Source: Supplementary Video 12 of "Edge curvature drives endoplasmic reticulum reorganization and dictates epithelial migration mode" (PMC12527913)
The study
The authors grow sheets of MDCK cells (dog kidney epithelium) around PDMS stencils, lift the stencils so that cells migrate into gaps with convex and concave edges, and compare the inside of cells at the two kinds of edge.

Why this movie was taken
It is part of the live imaging of the ER at the front of migrating cells, here at a concave edge; a companion movie shows a convex edge. The cells are a LifeAct (actin marker) line transfected with mApple-Sec61β, a general ER marker that labels both tubules and sheets. No drug is mentioned. Single panel, zoomed at the migrating front, inverted contrast: ER signal is black on white. The caption assigns no colour to LifeAct, so it is unclear whether actin is shown. Printed clock 0 to 8 min, 9 frames, so about 1 min apart; how long after stencil removal the clock starts is not stated. Scale bar 10 µm. Playback 10 frames per second.

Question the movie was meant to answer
How, if at all, do the shape, position and movement of the ER at the cell front change over these minutes at a concave edge?

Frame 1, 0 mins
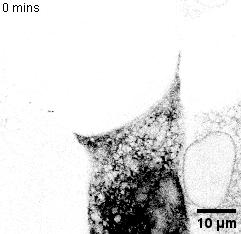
The ER is one continuous membrane system, running from the nuclear envelope through perinuclear sheets to a peripheral network of tubules and sheets. In other cells, motors and growing microtubules pull tubules outward, fusion joins them into a mesh, and curvature-stabilising and sheet-spacing proteins set the tubule-to-sheet balance. Sec61β sits in all of these membranes, so it reports where ER is, not which form it takes. In other epithelia, concave gap edges tend to close by contraction of an actomyosin cable, and convex ones by lamellipodial crawling; the experiment asks whether the ER at the front also differs.

Here one strongly expressing cell faces the gap with a smooth, inward-bowed margin stretched between two pointed corners, one drawn into a long, thin process. That shape suggests a tensed edge held at its ends, but no actin can be identified. The ER is densest around the paler nuclear region, then opens into an irregular mesh that already reaches the margin and both corners, with dense patches near each corner. Fainter, more even signal along the margin could be flat sheets or unresolved tubules. A weakly expressing neighbour shows its nuclear envelope as a thin outline. Movement cannot be judged yet.

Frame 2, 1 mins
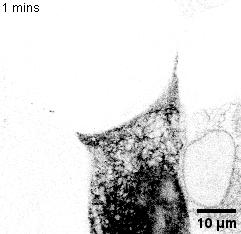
Within a minute the ER behind the concave margin has rearranged, while the cell outline has changed only slightly. Denser ER now lies in a narrow, nearly continuous band just inside the margin, following its curve from the blunt corner to the dense patch below the long process. Behind it the mesh has coarser gaps, and few of its junctions can be matched to the previous minute. Such turnover fits tubules sliding, fusing and retracting along microtubules. The band could be ER gathered along edge-parallel microtubules or actin, or compressed there by cortical flow; a small focus shift could also sharpen it.

The process keeps a more even ER signal at its base, either sheet-like membrane or unresolved tubules. The two corners have moved toward each other by roughly a micrometre in total, while the neighbour's nucleus barely shifts, so stage drift is an unlikely cause. Contraction along the edge would do this, but one interval cannot establish it.

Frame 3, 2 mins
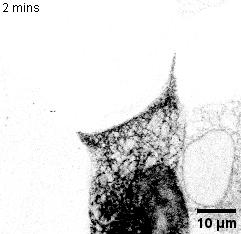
The ER keeps its dense band along the concave margin, now for a second frame, so the band looks like a persistent arrangement rather than a momentary one. Near the long process, the front of the denser membrane has moved forward by about 3 µm: it now fills the process base and lies close against the margin, where a fainter, even strip separated them a minute ago. The margin there advances only about 0.3 µm, so ER is redistributing within the cell, probably by tubule extension along microtubules or by flow with contracting cortex. Whether it forms sheets or packed tubules is unresolved.

Behind the band, the mesh again has new polygons, consistent with continued tubule fusion and sliding. The perinuclear ER ends in a sharper, dome-shaped front, which could be compaction or a focus change.

The process shifts roughly another 0.7 µm toward the blunt corner, which barely moves, while the neighbour's nucleus stays put. This fits edge shortening, but the process could simply be swinging.

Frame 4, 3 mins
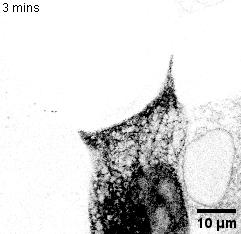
The ER keeps accumulating at the concave margin, mostly on the side of the long process. There the band becomes broader and denser, and its dense front moves about 2 µm further into the process base, while the margin itself advances less than half a micrometre. This third frame strengthens the case for ER redistributing within the cell, and focus alone would not easily explain such a one-sided gain.

Behind the band, several ER strands now run front to back, linking perinuclear ER to the margin between elongated gaps. They are probably tubules aligned on microtubules, a possible supply route, though mesh stretched between nucleus and margin would look similar. The perinuclear dome keeps its front, but paler patches have opened inside it, which fits a nuclear surface shifting in the focal plane better than lasting compaction.

The process moves about 0.6 µm toward the blunt corner, and the blunt corner itself moves inward by about 0.3 µm. Movement from both sides fits edge shortening better than swinging of the process alone.

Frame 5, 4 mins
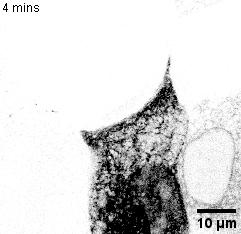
The cell's two front corners keep converging from both sides, which makes shortening of the concave edge more likely than simple swinging of the process. The blunt corner continues inward by roughly half a micrometre and the process moves a similar distance toward it, while the neighbour's nucleus stays nearly still. Contractile actomyosin could do this, but no actin or tension is seen.

The ER keeps filling the process base, where its dense front advances about another 1 µm, more slowly than before, and makes a broad wedge. The middle of the margin advances only 0.2 to 0.3 µm, so ER is still redistributing within the cell. The process base is itself widening as ER enters it, so cytoplasm is probably moving in too, and crowding of ER into a narrowing corner is unlikely.

Behind the band, most front-to-back strands have given way to rounder meshes, some edge-parallel segments and a sparse central area. The proposed supply route was therefore short-lived, or its tubules left the focal plane; the marginal band outlasts the network behind it.

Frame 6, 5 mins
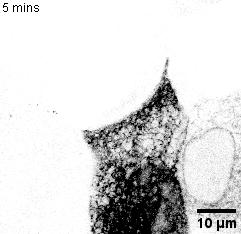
The marginal ER now loosens toward the blunt corner but stays concentrated at the other end of the concave edge. On the blunt side, the nearly continuous band and dense corner patch give way to a patchier mesh that still reaches the margin, while the wedge in the process base remains dense, with little further advance. The earlier note that the marginal band outlasts the network behind it therefore now holds mainly for the process side. Local tubule remodelling or relaxing compression could open the band; a focus change could contribute, although the process side is less affected.

Both corners again move inward by roughly half a micrometre, while the neighbour's nucleus stays put, further supporting edge shortening. The ER thins at one converging corner and stays dense at the other, whose base keeps widening, so convergence alone does not set how much ER a corner holds.

The mesh near the blunt-side flank has lost its oblique strands, but the sparse central area persists, so not all network features turn over within a minute.

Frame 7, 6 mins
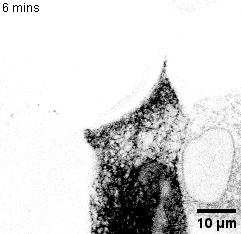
The ER gathers again at the blunt corner, where last minute's open mesh gives way to a dense patch joined to a more even strip along the margin. The loosening noted then was therefore brief and says little about lasting differences between the two corners. At the process base, the dense wedge persists but looks slightly more open and has stopped advancing, so ER there is probably being rearranged more than added.

Both corners again move inward by roughly half a micrometre while the neighbour's nucleus barely shifts. Such steady two-sided convergence fits continued shortening of the concave edge, probably by contraction, although no actin is identifiable.

Behind the margin, the sparse central area becomes a clearer, rounded gap edged by curved ER; an organelle could be excluding the ER there, or the membrane may lie out of focus. A domed perinuclear front reappears, with a paler interior. Its return suggests a nuclear or perinuclear surface moving through the focal plane rather than repeated compaction.

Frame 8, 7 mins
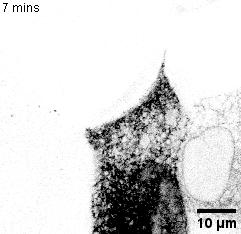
The ER stays concentrated along the concave margin but is spread differently: the process-base wedge opens into a more mottled mesh, while the band along the middle of the margin becomes narrower. The process base is still widening and its total ER signal does not fall, so the wedge is probably loosening as its space grows rather than sending membrane back. Tubule remodelling could open the mesh this way, though a focus change could contribute. At the blunt corner, the dense patch loosens slightly but still reaches the tip.

Behind the band, the rounded central gap shrinks yet keeps its place, and a paler area near the neighbour-facing flank becomes more distinct; organelles could be excluding ER from both. The perinuclear dome breaks up again, consistent with a surface passing in and out of focus.

Both corners move inward by about 0.3 to 0.5 µm while the neighbour's nucleus barely shifts sideways, so edge shortening continues, a little more slowly. The process also shows a longer, faint tip, either from extension or from entering focus.

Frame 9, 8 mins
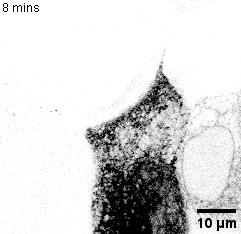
The cell's ER now separates more clearly into a marginal pool and a perinuclear pool, with a thinly filled zone between them. On the neighbour-facing side, much of the coarse mesh gives way to faint, even signal, about 15 to 20% weaker than a minute ago; the blunt side of the zone is unchanged. The loss joins the central gap to the pale flank area, so two separate organelles excluding ER now look less likely. ER could have retracted toward both pools, or the network there could have left focus. The dome's return as a sharp perinuclear front makes a focus contribution plausible.

The marginal ER remains dense from corner to corner, looking broader and more mesh-like on the process side. Its local density has fluctuated, but ER has stayed at this concave edge throughout the eight minutes; sheets and packed tubules remain unresolved.

Convergence of the corners has nearly paused: the blunt corner and the process tip stay put, and only the stem of the process bends inward by about half a micrometre. The process base widens toward both the gap and the neighbour instead of moving, and the adjoining margin advances slightly. The faint process tip shows no further extension.

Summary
The ER is one continuous membrane system, and Sec61β reports where it lies. In other cells, motors, growing microtubules and membrane fusion remodel its outer network. Here an irregular mesh already reached the concave margin and both corners at 0 min. By 1–2 min denser ER formed a band along the margin, and at 2–4 min it filled the base of the long process as a wedge, whose front advanced about 3, then 2, then 1 µm per minute. ER signal in the process base roughly tripled over the movie, while the area of the base less than doubled. The band loosened near the blunt corner at 5 min and partly recovered at 6 min; from 7 min the wedge became more open as its base widened, without losing total signal. At 8 min dense ER still lined the margin, separated from perinuclear ER by a thinly filled zone. Meanwhile both corners converged, shortening the straight distance between them from about 30 to 25 µm, at up to about 1 µm per minute early and hardly at all in the last minute. The margin advanced about 2 µm near the blunt corner and nearly 4 µm near the process, so part of the ER's forward movement simply follows the edge. Tubule remodelling and contractile flow remain possible mechanisms.

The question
Partly answered. The ER at this concave front changes shape from an open mesh (0 min) to a dense marginal band (1–2 min) and a broad corner wedge (3–6 min), then a broader, mottled band (8 min). Its position stays at the margin, and its gain is greatest at the process base. Its movement combines local remodelling within a minute, early accumulation near the process, and slow travel with the edge. The convex companion movie looks different: many ER tubules run front to back and reach into a broad, sparsely filled lamella. Single-plane images at one-minute intervals cannot separate sheets from packed tubules, track individual tubules or fully exclude focus effects, since the cell's in-plane signal rises by about one fifth overall. One cell per movie cannot show that concavity causes this arrangement.

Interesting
First, the concave edge shortens by about one fifth in eight minutes, with both ends moving inward while the neighbour's nucleus stays still. This could be actomyosin contraction: concave edges of MDCK gaps carry prominent, continuous actomyosin cables and forces parallel to the edge (PMC4510701). I am fairly sure of the shortening, but not of its cause here. Simultaneous LifeAct imaging, laser cutting of the edge and myosin inhibition would test it.

Second, a faint strip runs parallel to the margin about 2–3 µm ahead of it, distinct from about 2–3 min and growing stronger as it moves forward with the edge. It could be a thin, ER-poor lamella or actin-rich border, which would mean the ER boundary is not the true cell edge. In the two-colour companion movie of another concave edge, a LifeAct-rich belt 1–2 µm wide, with faint ruffles beyond it, does lie ahead of the dense ER. Confidence is low to moderate, because another cell or scattered light could also explain the strip. A membrane marker would test it.

Third, the process base widens as ER fills it, and marginal ER then stays dense while the zone behind it remains sparse. That zone's late thinning is modest and limited to the neighbour-facing side, so the two pools look separate mainly because the margin gained ER. Marginal ER might be held by attachment to the cortex or microtubules. Confidence is low because focus may contribute. Fast z-stacks, photobleaching of the marginal pool and microtubule depolymerisation would test this.

